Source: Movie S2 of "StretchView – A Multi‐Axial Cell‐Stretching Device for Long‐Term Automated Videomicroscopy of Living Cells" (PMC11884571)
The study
The authors build a vacuum-driven silicone (PDMS) device that stretches a thin transparent membrane carrying cultured cells on a microscope, and test it with monolayers of MDCK (dog kidney epithelial) cells.

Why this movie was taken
It is a test of long two-channel imaging during cyclic stretch. MDCK cells expressing E-cadherin-RFP (a cell-cell adhesion protein), seeded a day earlier on the collagen-coated membrane, undergo 5% radial (equal in all directions) stretch with a 20 s period. Left: phase contrast. Right: E-cadherin fluorescence in false colour, dark blue low to yellow high (20 to about 150 arbitrary units). Unstretched and stretched states are shown alternating. Images were acquired every 50 s for about 12 h; the file has only 146 frames, so it is probably subsampled. Clock in minutes; scale bar 100 µm.

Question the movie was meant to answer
Can both channels be followed over hours of cyclic stretching, and what, if anything, happens to the cells and the E-cadherin signal?

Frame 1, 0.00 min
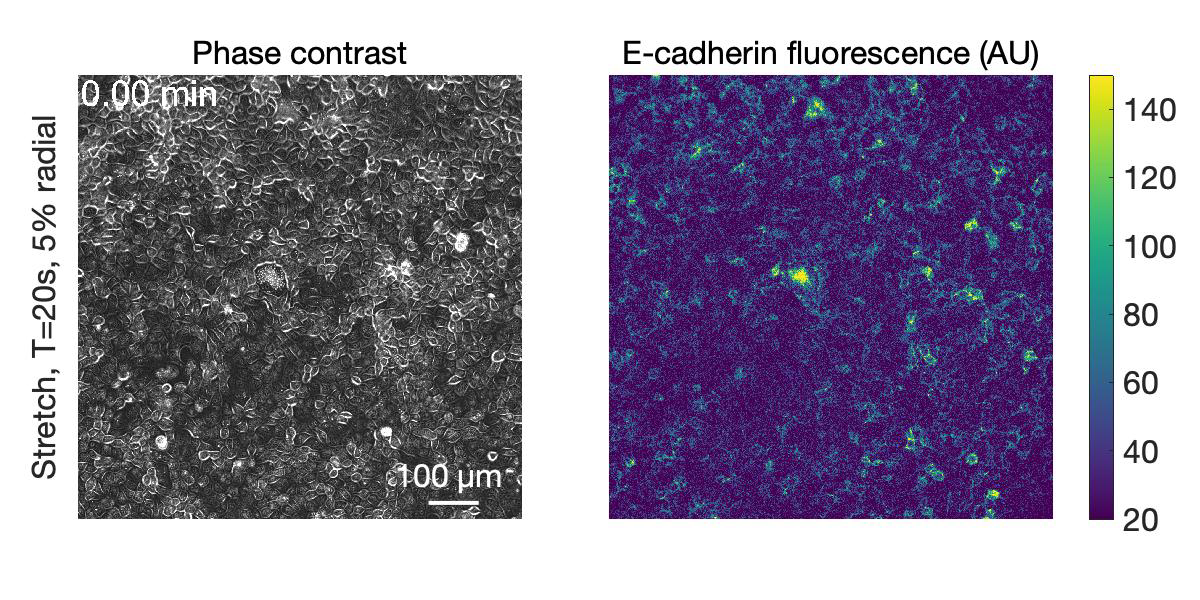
These MDCK kidney cells form a crowded epithelial sheet on a deformable collagen-coated membrane, with no obvious cell-free gap. Each cell grips the collagen through integrins and its neighbours through E-cadherin, whose outer domains pair between cells while catenins tie its tail to contractile actomyosin. From other work, tension on this linkage unfolds α-catenin and recruits vinculin, reinforcing the junction, and stretch can also trigger division or Yap1 and β-catenin signalling. A 5% radial strain enlarges cell area by about 10% every 20 s, so the test is whether adhesion holds, strengthens or remodels over hours of repeated loading.

At the start, the sheet looks continuous, with phase-bright borders outlining tightly packed cells. E-cadherin-RFP traces some of these outlines, but most of the sheet is near the bottom of the scale and a few cells or small groups are far brighter, probably reflecting uneven transgene expression; faint cells may still have ample native, unlabelled E-cadherin. The strongest signal coincides with an unusually large, granule-filled cell, perhaps vacuolated or degenerating, where some of the signal could be internal protein or autofluorescence rather than junctions. A few refractile, rounded bodies are dividing, dying or extruded cells, which one frame cannot separate.

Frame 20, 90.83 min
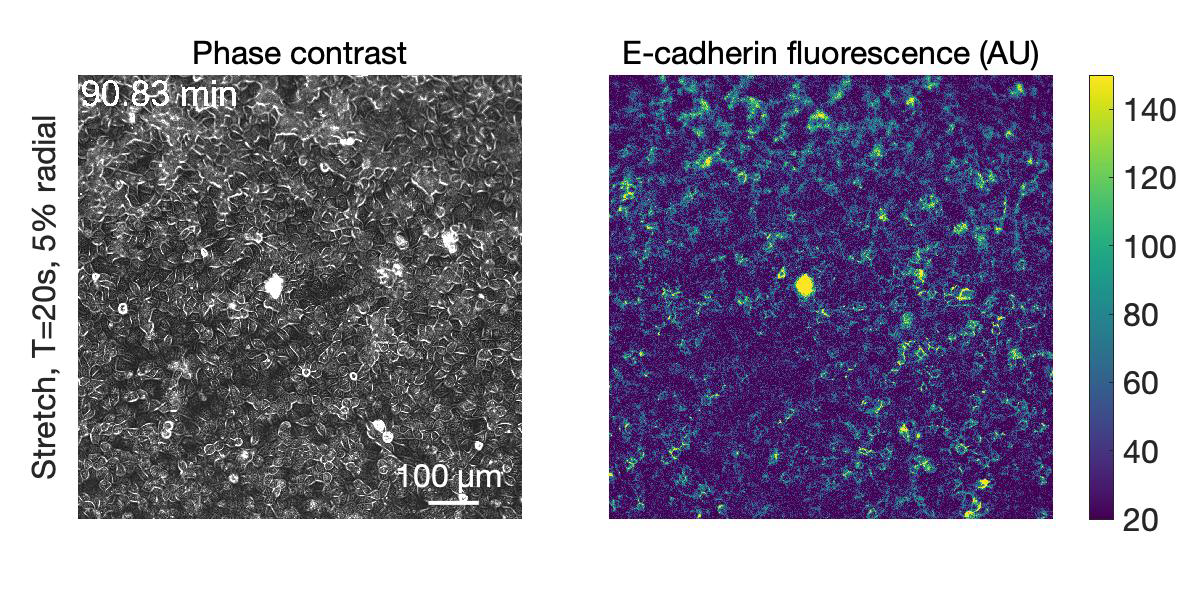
The sheet is shedding a failing cell while staying sealed. Between about 11 and 40 min the large granular cell contracts into a compact, highly refractile body, and it stays that way to the end of this interval without dividing. This supports the earlier suspicion of degeneration and makes mitosis unlikely. At 20-30 min a dark rim still separates the contracting body from its neighbours, and by 40 min they have closed up against it. In MDCK sheets, neighbours seal under a dying cell with crawling protrusions and squeeze it out with actomyosin cables (PMC7810754); that probably happens here. The strong fluorescence first sits in the granular core, then fills the whole body as it compacts, which fits a shrunken, thicker cell or dying-cell autofluorescence better than stronger junctions. Several smaller rounded bodies also appear and persist, probably more extruded cells, though stretch cannot be blamed without an unstretched control.

E-cadherin-RFP outlines more cells now, but the signal rises and falls between frames, probably with stretch state or focus, so comparing this frame with the first exaggerates the gain. Against the similarly bright 11 min state, the rise is only modest, perhaps early junctional accumulation.

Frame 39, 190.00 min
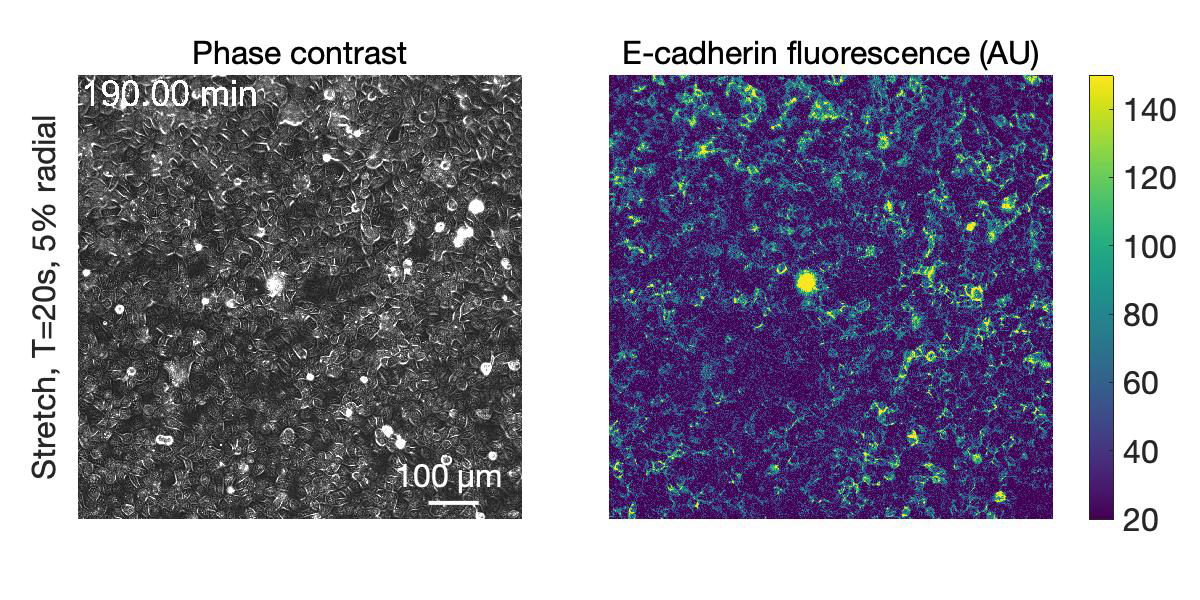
The sheet is building up E-cadherin along its junctions while continuing to lose single cells. The 50 s sampling against a 20 s cycle should alternate between opposite stretch phases, so like must be compared with like. In the phase matching this frame, E-cadherin-RFP climbs gradually from 110 to 190 min, and the opposite phase also brightens. That strengthens the earlier tentative case for accumulation: outlines join into longer cell-to-cell chains, though weakly labelled regions stay faint. Maturation after recent seeding could deliver or stabilise E-cadherin at contacts; tension-driven reinforcement is equally possible, as is slow focus drift.

Between 140 and 160 min, near an existing cluster of rounded bodies, another cell becomes compact and refractile and gains a condensed fluorescent spot, as the large failing cell did. A small body present since 110 min stays round for 80 min, longer than mitotic rounding usually lasts, favouring extrusion or death. The large body now looks looser and more granular, probably disintegrating, yet no gap opens beside any of them.

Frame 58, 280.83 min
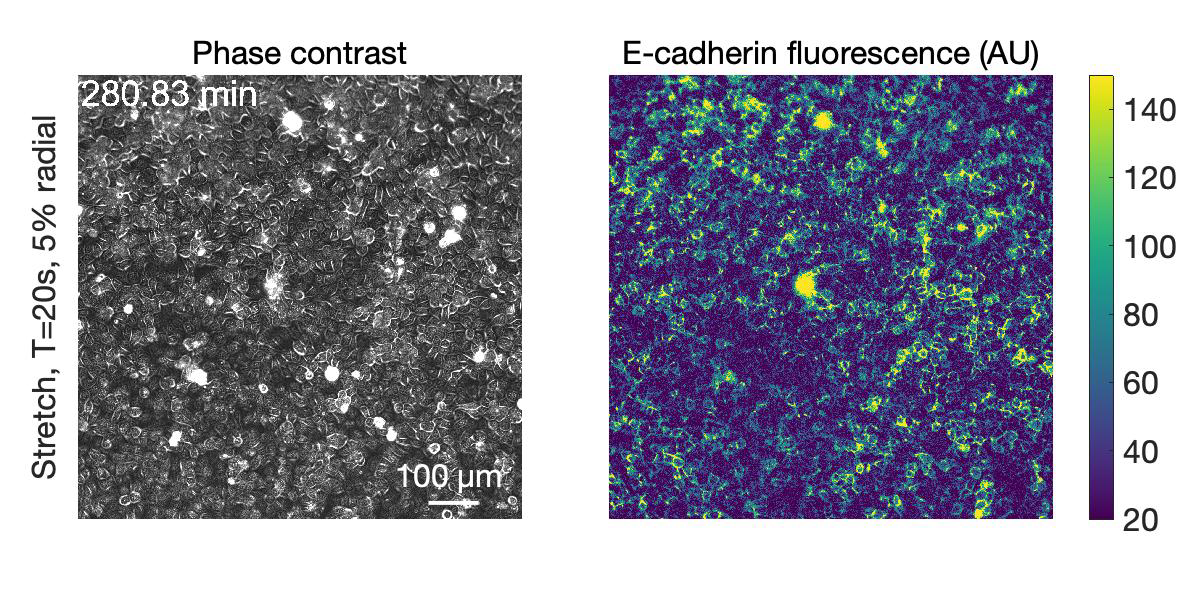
The sheet keeps losing occasional cells, including unusually large ones, as labelled junctions become more continuous. Near the top, a broad, flat cell with E-cadherin-RFP signal collapses into a large refractile body between about 230 and 240 min, and its signal condenses with it. To the lower left, a granular spread cell, already faint before it fails, compacts from about 210 min into a refractile body that stays compact beside a granular residue and is only weakly fluorescent. That difference makes autofluorescence common to dying cells a less likely explanation for the bright bodies; retained E-cadherin-RFP in high expressers fits better. Below centre, a flat, unlabelled cell turns textured at 190 min and is a round refractile body by 200 min, which persists for 80 min with hardly any signal, so it too is probably dying or extruded rather than dividing. No gap is resolved, so neighbours probably seal each site.

Within matching stretch phases, E-cadherin-RFP rises modestly from 190 to 270 min and from 201 to 281 min. Closed cell outlines become more common, consistent with junction maturation, but stretch-driven reinforcement and focus drift remain possible.

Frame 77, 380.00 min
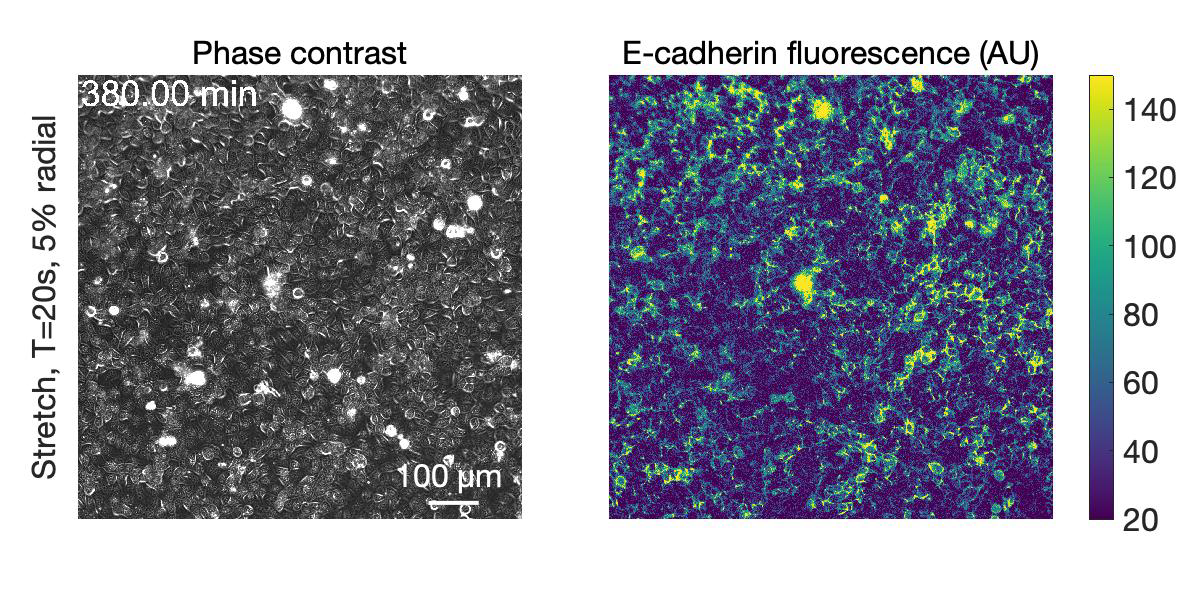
The sheet is still accumulating E-cadherin-RFP at its contacts, at about the same pace as before. In matching stretch phases, junctions brighten from 300 and 330 min to 350 and 380 min, and the opposite phase also rises between 311 and 361 min. More outlines join across the upper and right regions, while the same bright and faint patches stay roughly in place. That suggests existing contacts gain cadherin without much large-scale cell mixing. Slower cadherin removal or continued delivery could cause this; without an unstretched control, stretch, maturation and focus cannot be separated.

Cell loss continues at scattered sites. A small rounded cell below centre becomes a close pair of bodies by about 290 min and is ragged by 380 min, so fragmentation is more likely than a healthy division. A refractile body near the right edge turns granular between 330 and 350 min and leaves its residue in place, which suggests that a dead cell breaks down there rather than detaching. The right-hand cluster rearranges, supporting loosely held, extruded cells. A new ring-like cell beside the central granular remnant persists from 350 to 380 min, too briefly to separate mitosis from extrusion. No gap is resolved.

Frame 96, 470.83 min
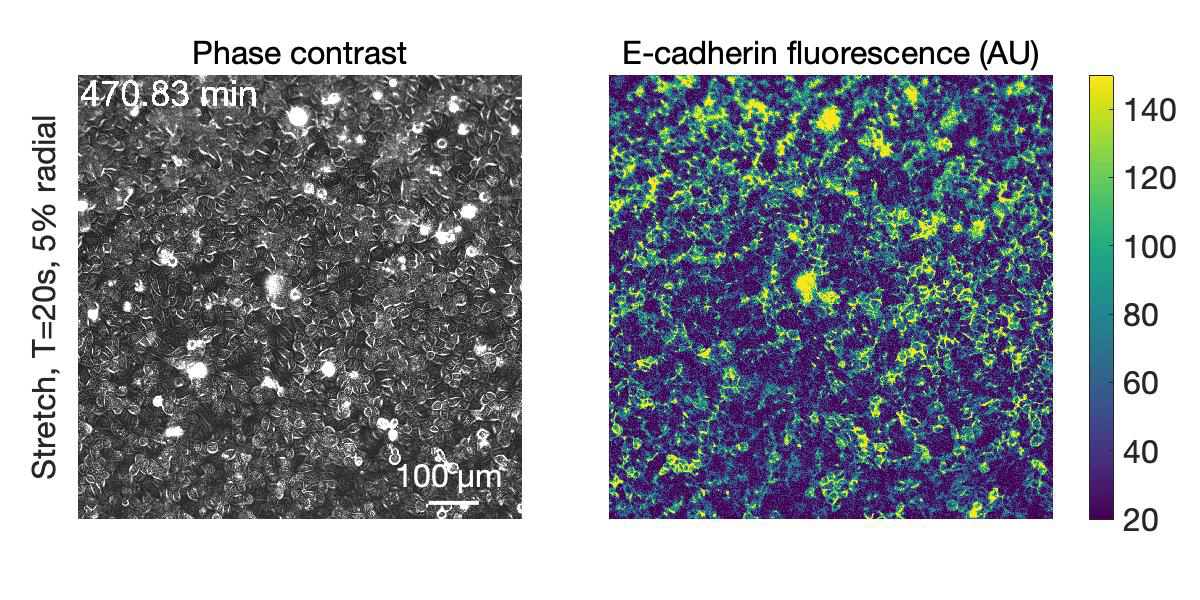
The sheet keeps gaining E-cadherin at its contacts while staying confluent, but this pair of frames overstates the gain because they fall in opposite stretch phases. Within the current frame's phase, E-cadherin-RFP brightens from 391 to 441 and 471 min, and more outlines join through the centre and lower right. The opposite phase climbs nearly as much, about 6% from 380 to 460 min against about 8% here. Parallel gains in both states favour slow, genuine accumulation, although a focus drift common to both is not excluded.

The ring-like cell beside the central granular remnant is still round after about two hours, favouring extrusion over mitosis. The remnant itself becomes smoother and more swollen, perhaps as the dying cell loses volume control. Another rounded cell becomes clear by 410 min beside an existing one above centre and persists for an hour, so it too is probably extruded. One in the upper right rounds up from about 430 min and is a clear ring by 440 min, too recent to classify. No gap is resolved, so neighbours probably keep sealing each site under the cyclic load.

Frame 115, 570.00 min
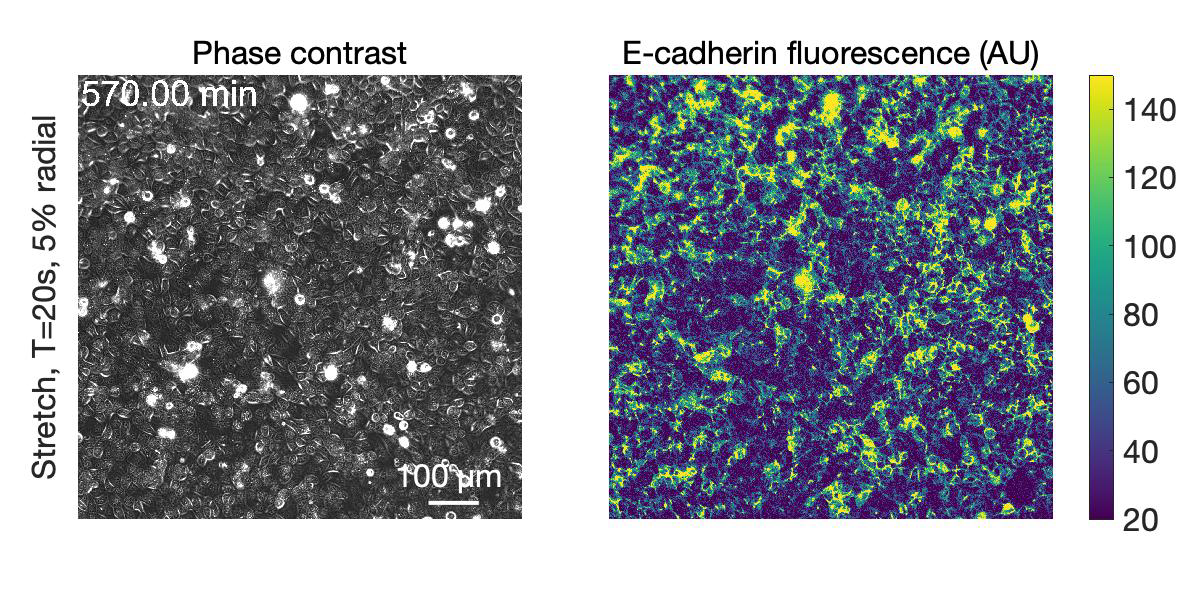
The sheet remains sealed while it goes on adding junctional E-cadherin and shedding cells. These two frames fall in opposite stretch phases, so their direct comparison understates the gain: within the current phase, E-cadherin-RFP rises from 490 through 540 to 570 min, and the opposite phase also brightens from 501 to 551 min. The rise is, if anything, slightly faster than before. The right half now forms a more continuous network of outlines, whereas a central-left region stays faint. Maturation, stretch-driven stabilisation and focus drift still cannot be separated.

Below and right of centre, a spread cell becomes compact and refractile by 510-520 min, then ragged by 570 min, which favours death over division. Nearby, one cell rounds up by 510 min and a separate granular spread cell beside it condenses by 540 min; they form a close pair, but they are neighbours failing in turn, not daughters. The right-hand bodies regroup from a line into a compact cluster, as loosely held cells would. The central remnant turns ragged and its fluorescent patch shrinks, consistent with breakdown, while its ring-like companion is still round after over three hours, making normal mitosis very unlikely.

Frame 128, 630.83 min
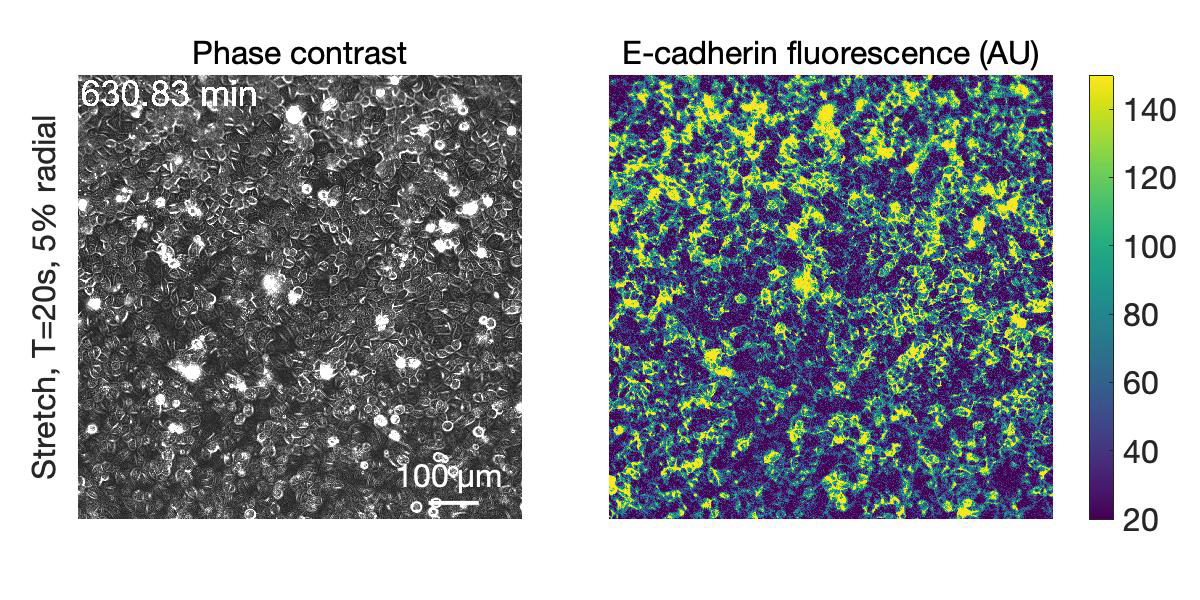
The sheet now shows its elastic recoil: neighbouring cells move closer together throughout the field by about 6-7% in each direction, slightly more than the nominal strain. The previous frame therefore caught the stretched state and the current one the relaxed state. Adhesion still carries the deformation coherently after more than 10 h, with no gap resolved. Most of the apparent jump in E-cadherin-RFP accompanies this switch between 600 and 611 min, far too abrupt for junction growth. Relaxation packs more labelled borders into the same area, and a focus change may add to it. Within each state the signal still rises, by about 3% from 570 to 600 min and about 1% from 611 to 631 min, so accumulation continues gradually beneath the faster stretch effect.

The ring-like companion of the central remnant shrinks into a compact, refractile body by 580 min and stays compact, so after more than three hours as a ring it most likely dies. A second cell rounds up against it: a curved outline appears by 610 min and a clear ring by 620 min. The two then sit side by side, and the newcomer is too recent to separate mitosis from extrusion. The right-hand bodies keep regrouping, consistent with weakly attached, extruded cells.

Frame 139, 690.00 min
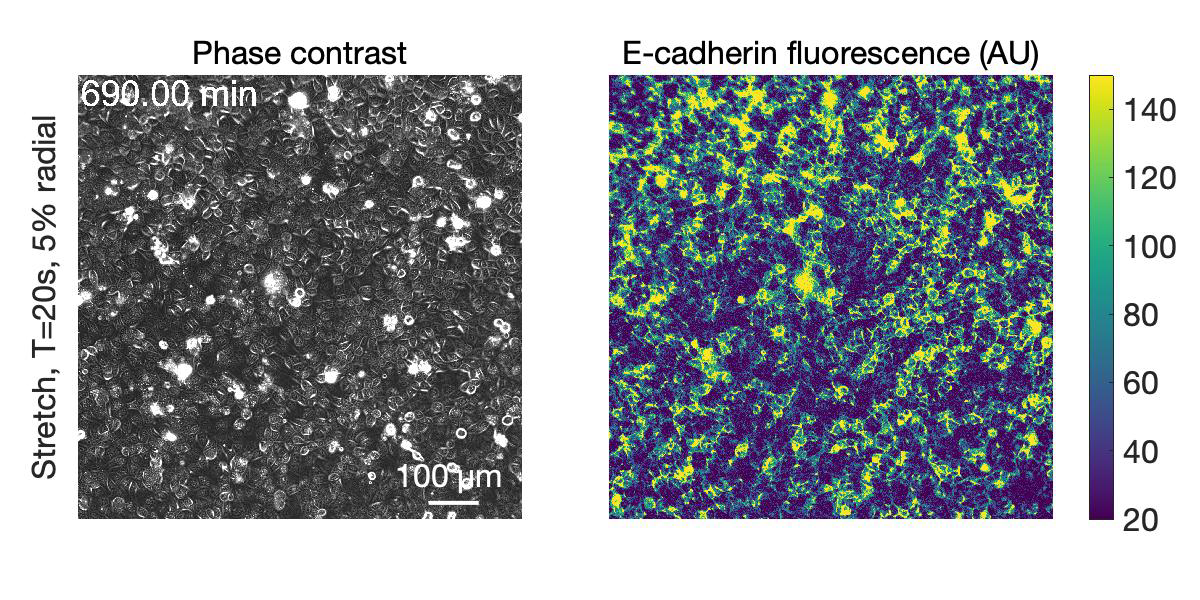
The sheet follows the membrane back into its stretched state between 651 and 660 min: landmarks spread apart by about 6-7% across the field, and no gap is resolved. This reverses the earlier recoil, so coherent deformation is still reversible after 11 h. Most of the apparent loss of E-cadherin-RFP arrives with this switch, too abruptly and widely to be junction disassembly; lower label density and a focus shift are likelier. From 660 to 690 min the stretched-state signal still creeps up by 1-2%, so accumulation has slowed modestly but not stopped.

Cells also continue to fail singly. Just left of the central remnant, a labelled cell rounds up by 641 min, stays ring-like through 680 min, then shrinks into a bright body by 690 min, its E-cadherin-RFP condensing into a spot. Another, above and right of centre, is round by 660 min, irregular at 680 min and compact at 690 min. Mitotic rounding could explain their first stage, but shrinkage without visible daughters favours death, perhaps apoptosis. Closer to the remnant, on its upper left, another cell becomes round between about 660 and 690 min; it is too recent to classify. The unstretched control needed to blame strain is still missing.

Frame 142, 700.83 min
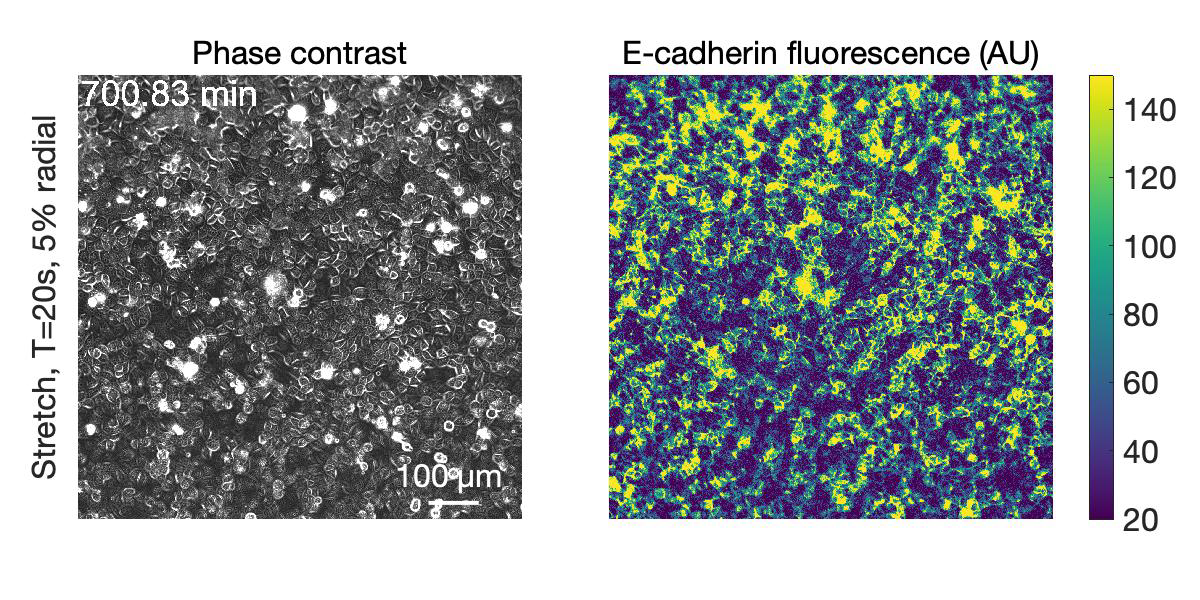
The sheet recoils, re-extends and recoils again as one adhering tissue, with its landmarks moving about 6-7% closer together in each relaxed state. The first recoil occurs between 690.00 and 690.83 min: 50 s equals two and a half stretch cycles, so consecutive samples catch opposite phases. E-cadherin-RFP brightens with that recoil, dims in the stretched state at 700.00 min and recovers by 700.83 min. Such rapid reversal of the same pattern confirms that label packing, perhaps with focus, rather than junction assembly, dominates this change: the recoil packs about 14% more tissue into the same area, enough to explain a brightening of roughly this size. Within each state, E-cadherin-RFP changes by only about 1% over 10 min. That is no more than the slow rise seen earlier would give, so this interval cannot show whether accumulation has stopped.

The newly shrunken cell left of the central remnant stays compact with its E-cadherin-RFP spot and no daughters, strengthening the case for death. Most extruded-looking bodies move with the sheet, so they remain at least loosely attached. A dark, bright-edged patch below and right of centre could be a flat cell or a small gap, but it does not widen.

